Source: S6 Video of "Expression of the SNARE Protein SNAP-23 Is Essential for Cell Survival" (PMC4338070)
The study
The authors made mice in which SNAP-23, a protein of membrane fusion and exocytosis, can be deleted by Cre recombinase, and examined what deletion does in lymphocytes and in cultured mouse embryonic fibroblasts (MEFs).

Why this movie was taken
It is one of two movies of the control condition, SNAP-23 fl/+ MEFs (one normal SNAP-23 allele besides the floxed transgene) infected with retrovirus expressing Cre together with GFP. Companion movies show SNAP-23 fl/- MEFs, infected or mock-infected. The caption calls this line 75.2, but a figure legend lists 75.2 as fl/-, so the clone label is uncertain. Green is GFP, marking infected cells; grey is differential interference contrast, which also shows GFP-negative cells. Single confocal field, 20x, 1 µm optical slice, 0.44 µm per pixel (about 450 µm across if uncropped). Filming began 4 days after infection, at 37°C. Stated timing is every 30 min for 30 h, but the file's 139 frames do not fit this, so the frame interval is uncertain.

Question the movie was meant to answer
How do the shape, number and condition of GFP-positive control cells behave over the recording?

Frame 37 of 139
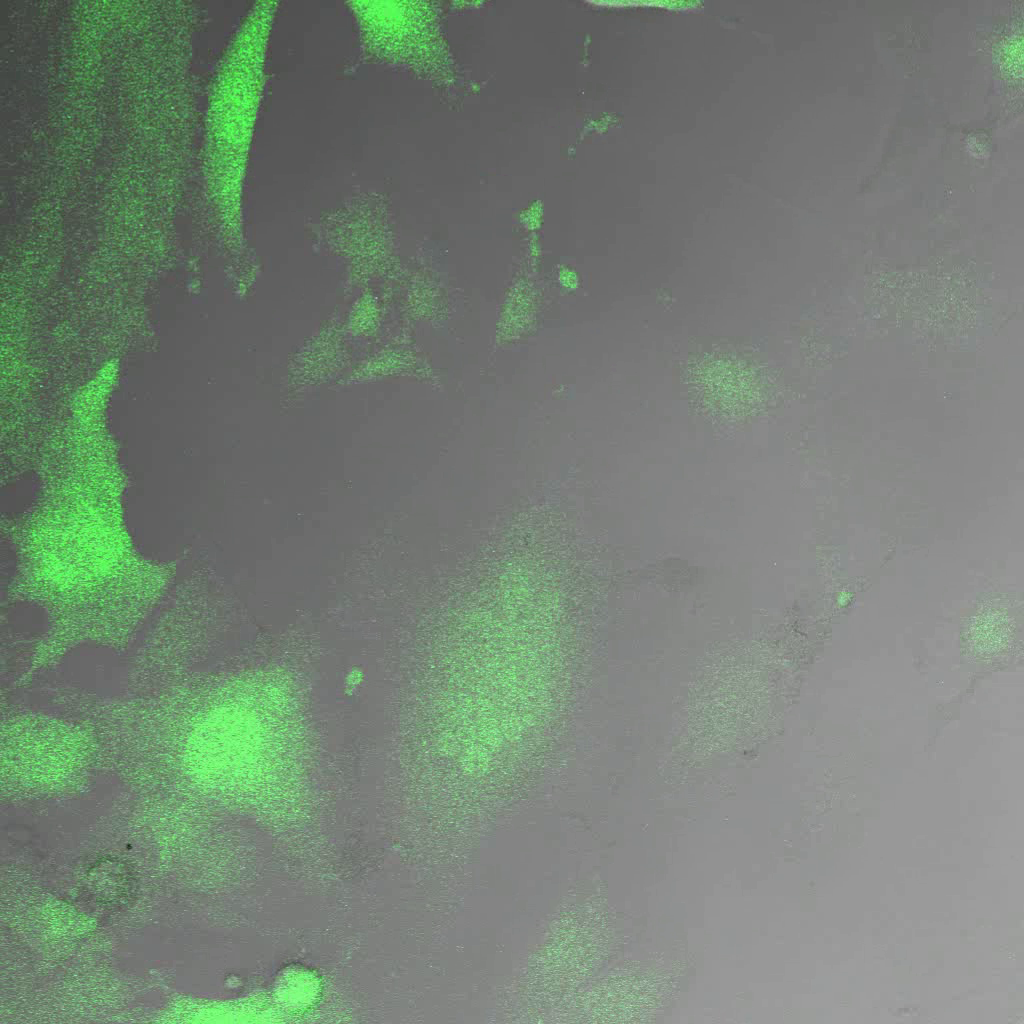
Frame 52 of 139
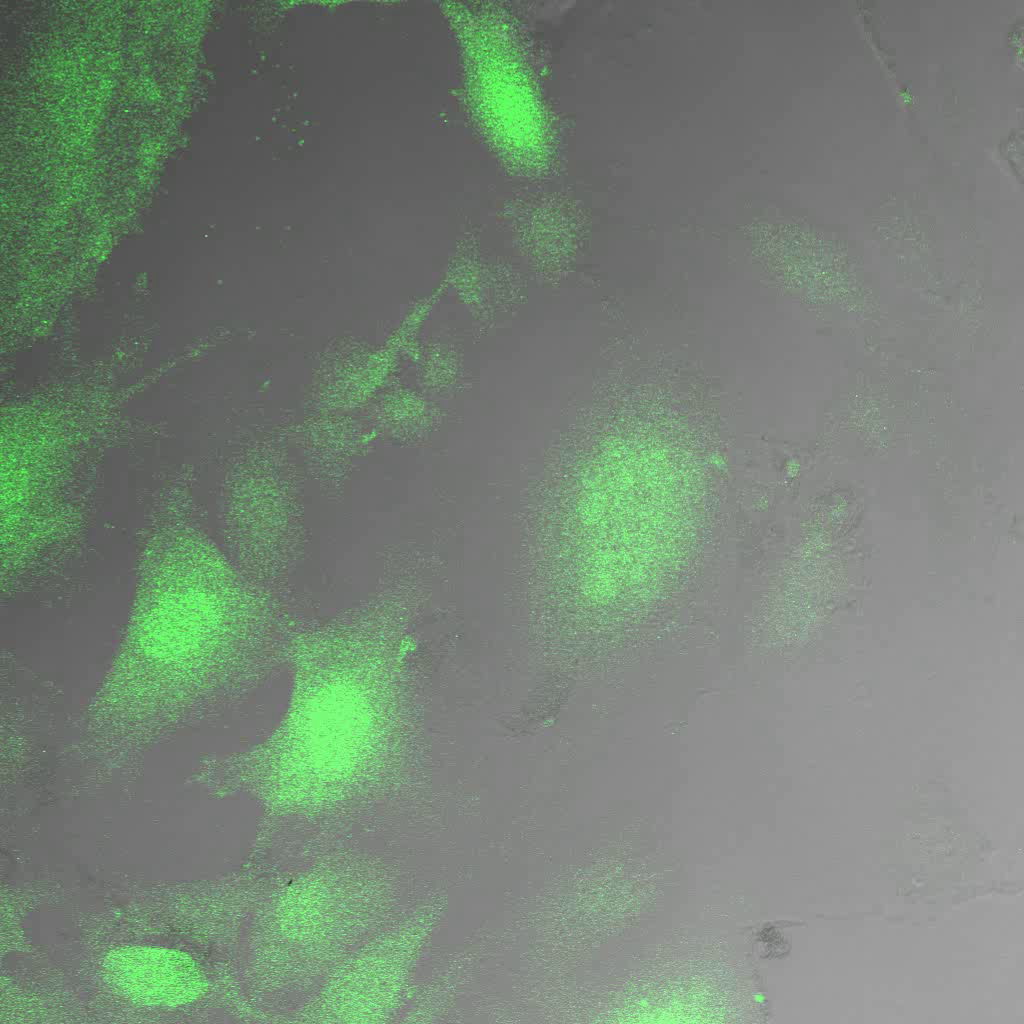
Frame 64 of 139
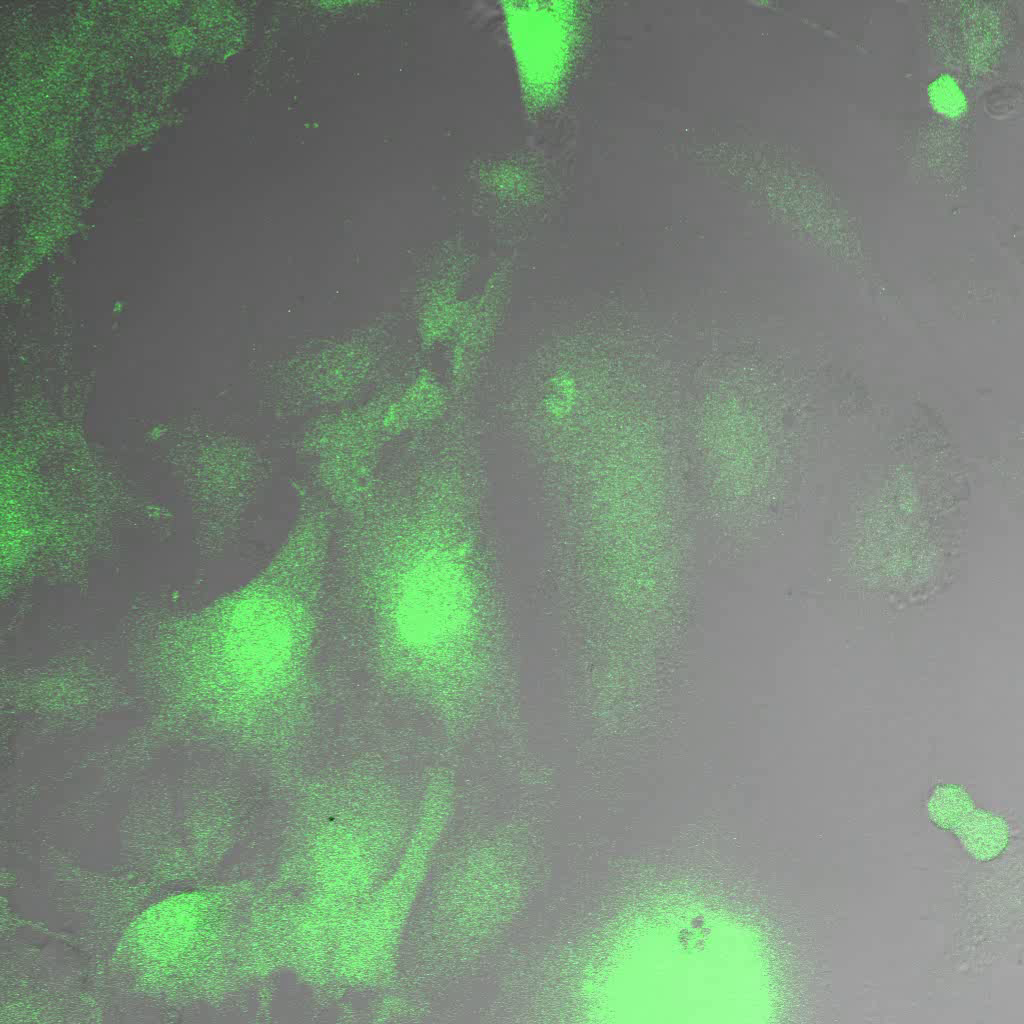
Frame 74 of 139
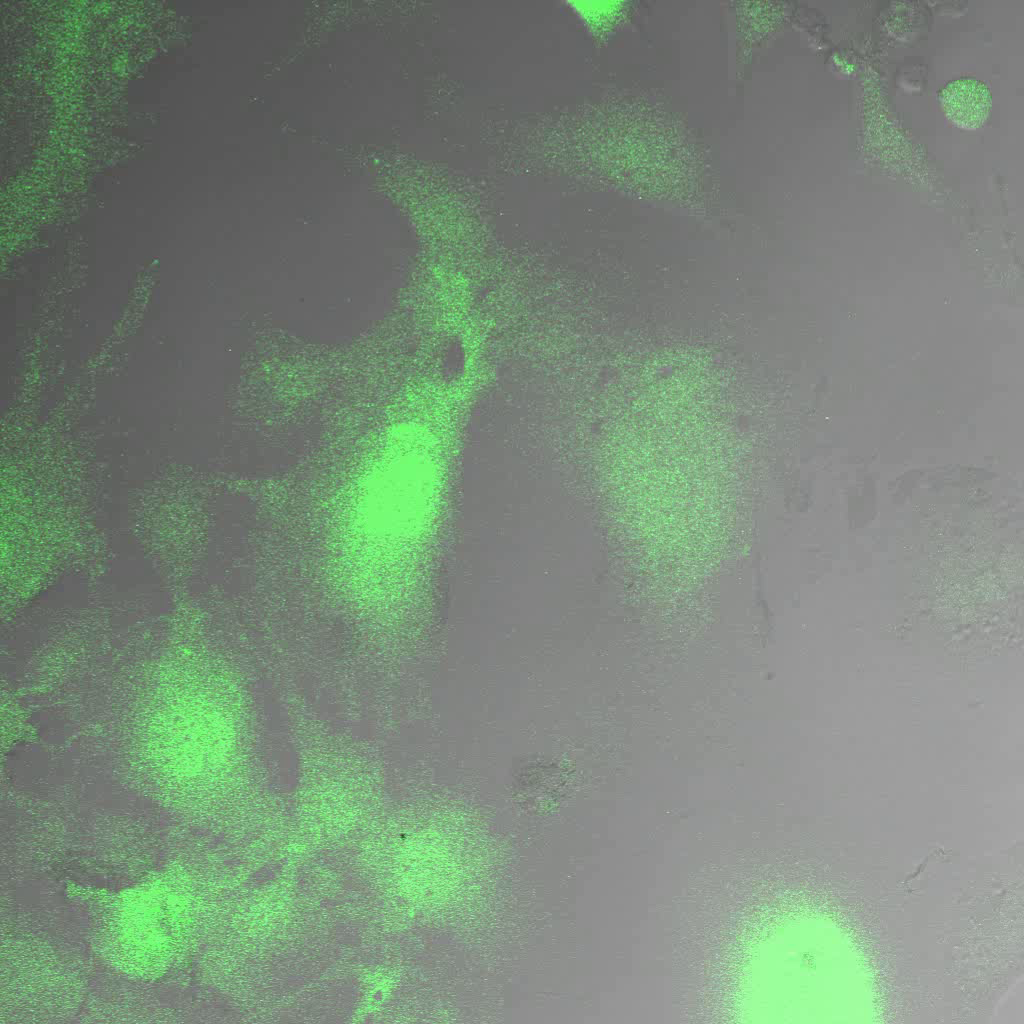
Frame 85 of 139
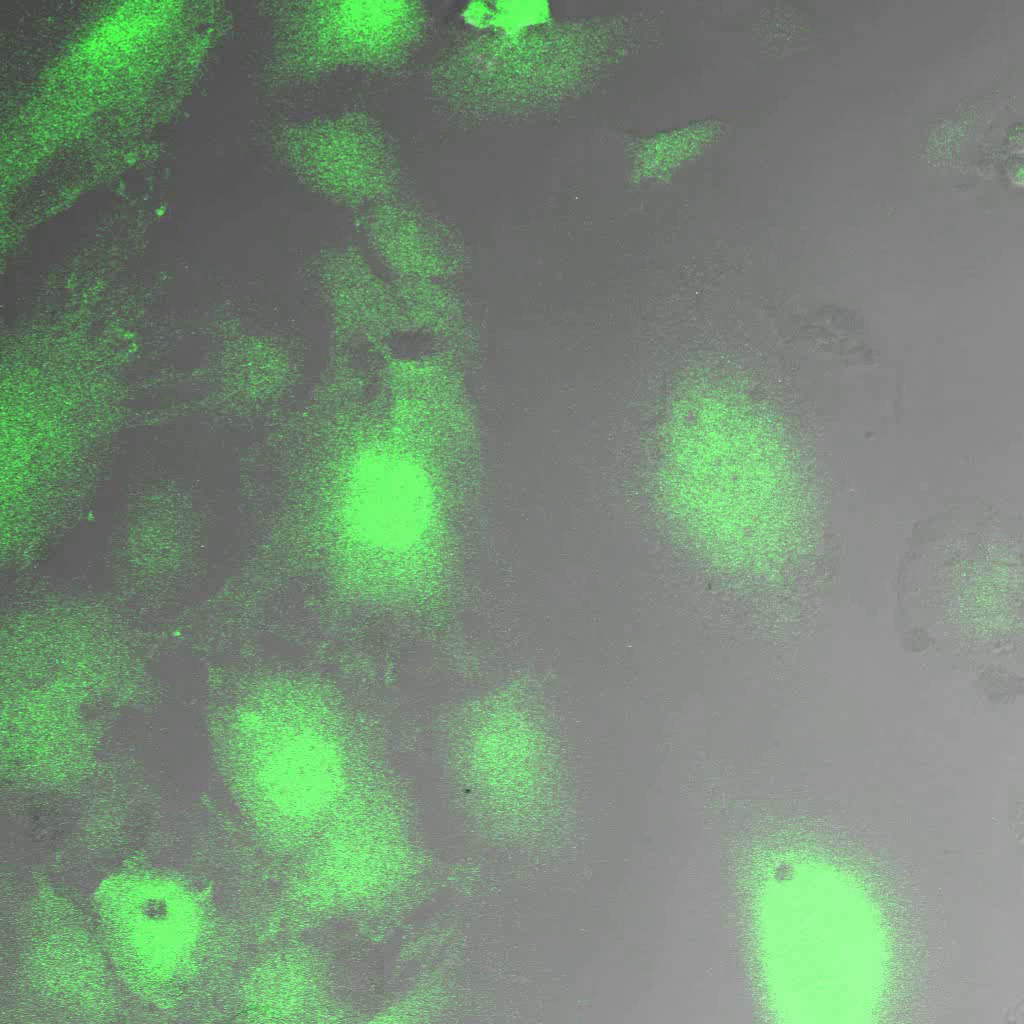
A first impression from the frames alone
A cell with a grape-like centre splits into several lobes, seems to rejoin, and apparently survives to the end. Seen: from about frames 28-52 the cell's centre holds several round, GFP-enriched profiles. It retracts by frame 56, forms about four lobes with branching clefts at frame 60, and is a long dim sheet at frames 64-68. One compact cell occupies that place at frames 71-90. A large cell on a plausible continuous path is still spread at frames 107, 119, 130 and 139. Known: GFP enters nuclei, and polyploid fibroblasts can divide multipolarly or fail cytokinesis. Inference: the round profiles may be multiple nuclei or micronuclei, so one cell may link earlier failure, multipolar furrowing, regression and long survival. The notes do not follow it this far. Identity is least secure at the right edge around frames 96-107, and lobes may be blebs or overlapping cells.

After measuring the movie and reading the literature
Giant cell seems to fail a multi-way division
In a control culture expressing Cre and GFP, one giant fibroblast with a lumpy, possibly multinucleate centre rounded up, split into several lobes at once, probably merged back into one cell, and was still spread and bright at the end of the movie.

What cannot be settled comes first: nothing in this file marks DNA, membrane or spindle, and no Cre-free GFP control exists. The full sequence was seen in one cell.

A fibroblast that has once failed to divide holds extra nuclei and centrosomes, so its next division may go several ways. The first reader suggested that one giant cell here does this, rejoins and survives. The visible events are confirmed; the nuclear history is not.

From frame 28 to 55 the cell is broad and flat, with several round GFP-rich bodies at its centre. GFP is nuclear-enriched in neighbours, so these may be nuclei or micronuclei. At 56 the cell retracts; by 58 its core mask has fallen from 29,129 to 19,641 pixels while mean signal nearly doubles, and the bodies are gone. This fits mitotic rounding. At 59 it blebs along several arms; at 60 four unequal lobes meet at a branched cleft. Two parts are joined by 62. The third keeps a gap to 65, which then fills. Against a clean merger, the cleft score is 0.75 at 66 and 0.77-0.84 at 72-78, between true daughters (0.64-0.69) and the intact cell (0.85-0.88); it also missed the visible gap at 63-65. It is 0.80-0.92 at 80-110. Daughters pressed together remain the main rival.

Survival of the mass is better supported. Step overlap after frame 60 stays at 0.80 or more, although the mask is disturbed at 107 (intersection over union 0.57), where the cell also begins to leave the field. Vacuoles and one-frame inspection support identity. It is still spread and bright at 139.

Four giant-cell events were followed in the two fl/+ movies. One gave four daughters, one about three, and two, including this one, ended as a single mass. Only this cell went from multiple lobes to one mass. The fl/- and mock movies are not a valid negative: two were sampled coarsely, one lacks GFP, and one was not viewed.

The paper says only that these controls appeared healthy, while transduction slowed growth. Fig 6 and S1 Fig show counts and death, not division, and support 75.2 being fl/+.

The biology is familiar. The nearest paper opened reports multipolar mitosis in tetraploid MEFs; failed cytokinesis followed by multipolar division, and multipolar mitosis without division, are known in cancer cells. What is left is one probable new example of a known process. Cause, whether Cre, virus, light or SNAP-23 dose, is untested.

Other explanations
(1) Two or three daughters stayed pressed together or overlapped and were imaged as one mass (about 20%). For: gap to 65, scores 0.75 at 66 and 0.77-0.84 at 72-78. Against: no part leaves in frames 67-139, no clear cleft at 80-110, whereas the four daughters at 19-24 separated. 
(2) Stress retraction and blebbing without mitosis (about 7%). For: no DNA marker, other cells here shrink and bleb. Against: profiles vanish, branched furrows appear together, spreading returns quickly, as in true divisions nearby. 
(3) Identity swap at the right edge (about 3%). For: overlap mask disturbed at 107. Against: one-frame inspection at 96-111, vacuoles, overlap at least 0.80. 
(4) The round profiles are vesicles, lobes of one nucleus or small overlying cells (open, perhaps 25%; independent of 1-3). This would remove the claim of earlier failure, not that of failed cleavage. 
(5) Cause: Cre activity, infection, imaging light, spontaneous culture polyploidy or SNAP-23 dose cannot be separated.

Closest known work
NEAREST OPENED: PMC3208627 (passages): live imaging of cytochalasin-made binucleate MEFs; 88% of p53+/+ and 94% of p53-/- tetraploid MEFs enter mitosis, with multipolar mitosis in 38% of p53-/-. Same: cell type, multipolar mitosis after polyploidy. Differs: drug-made tetraploids and spindle polarity; the passages read do not describe multi-lobed cleavage merging back. 
PMC6721694 (opened, passages): heated cancer cells; cytokinesis failure, polyploidy, then multipolar divisions. Same linked sequence; other cells and trigger. 
PMC9957731 (opened, passages): multipolar and restitution endomitosis in polyploid giant cancer cells with chromatin and tubulin markers. Same outcome class, stronger evidence, cancer cells. 
Abstract openings only: PMC4891019 (cytokinesis regression gives multinucleate cells and multipolar mitosis), PMC3248137 (multipolar mitosis after mouse fibroblast tetraploidization). 
LEFT AS NEW: only one example, without induced tetraploidy by drug, in a GFP-Cre fl/+ MEF culture that the paper calls healthy. Searches on SNAP-23 and cytokinesis and on Cre and polyploidy returned nothing directly matching, but they were few.

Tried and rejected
Fixed-threshold segmentation merged the cell with neighbours at frames 25-31 and from 70; replaced by an adaptive track. Integrated GFP not used for conservation: it changes with height in a 1 µm slice (it fell from 2,967k-unit scale values near rounding to under 1,000k when flat). Overamplified green view saturated. High-pass DIC gave only compression noise. The four-daughter event at 12-24 served only as a positive control. No hours given, because 139 frames do not fit the stated interval.

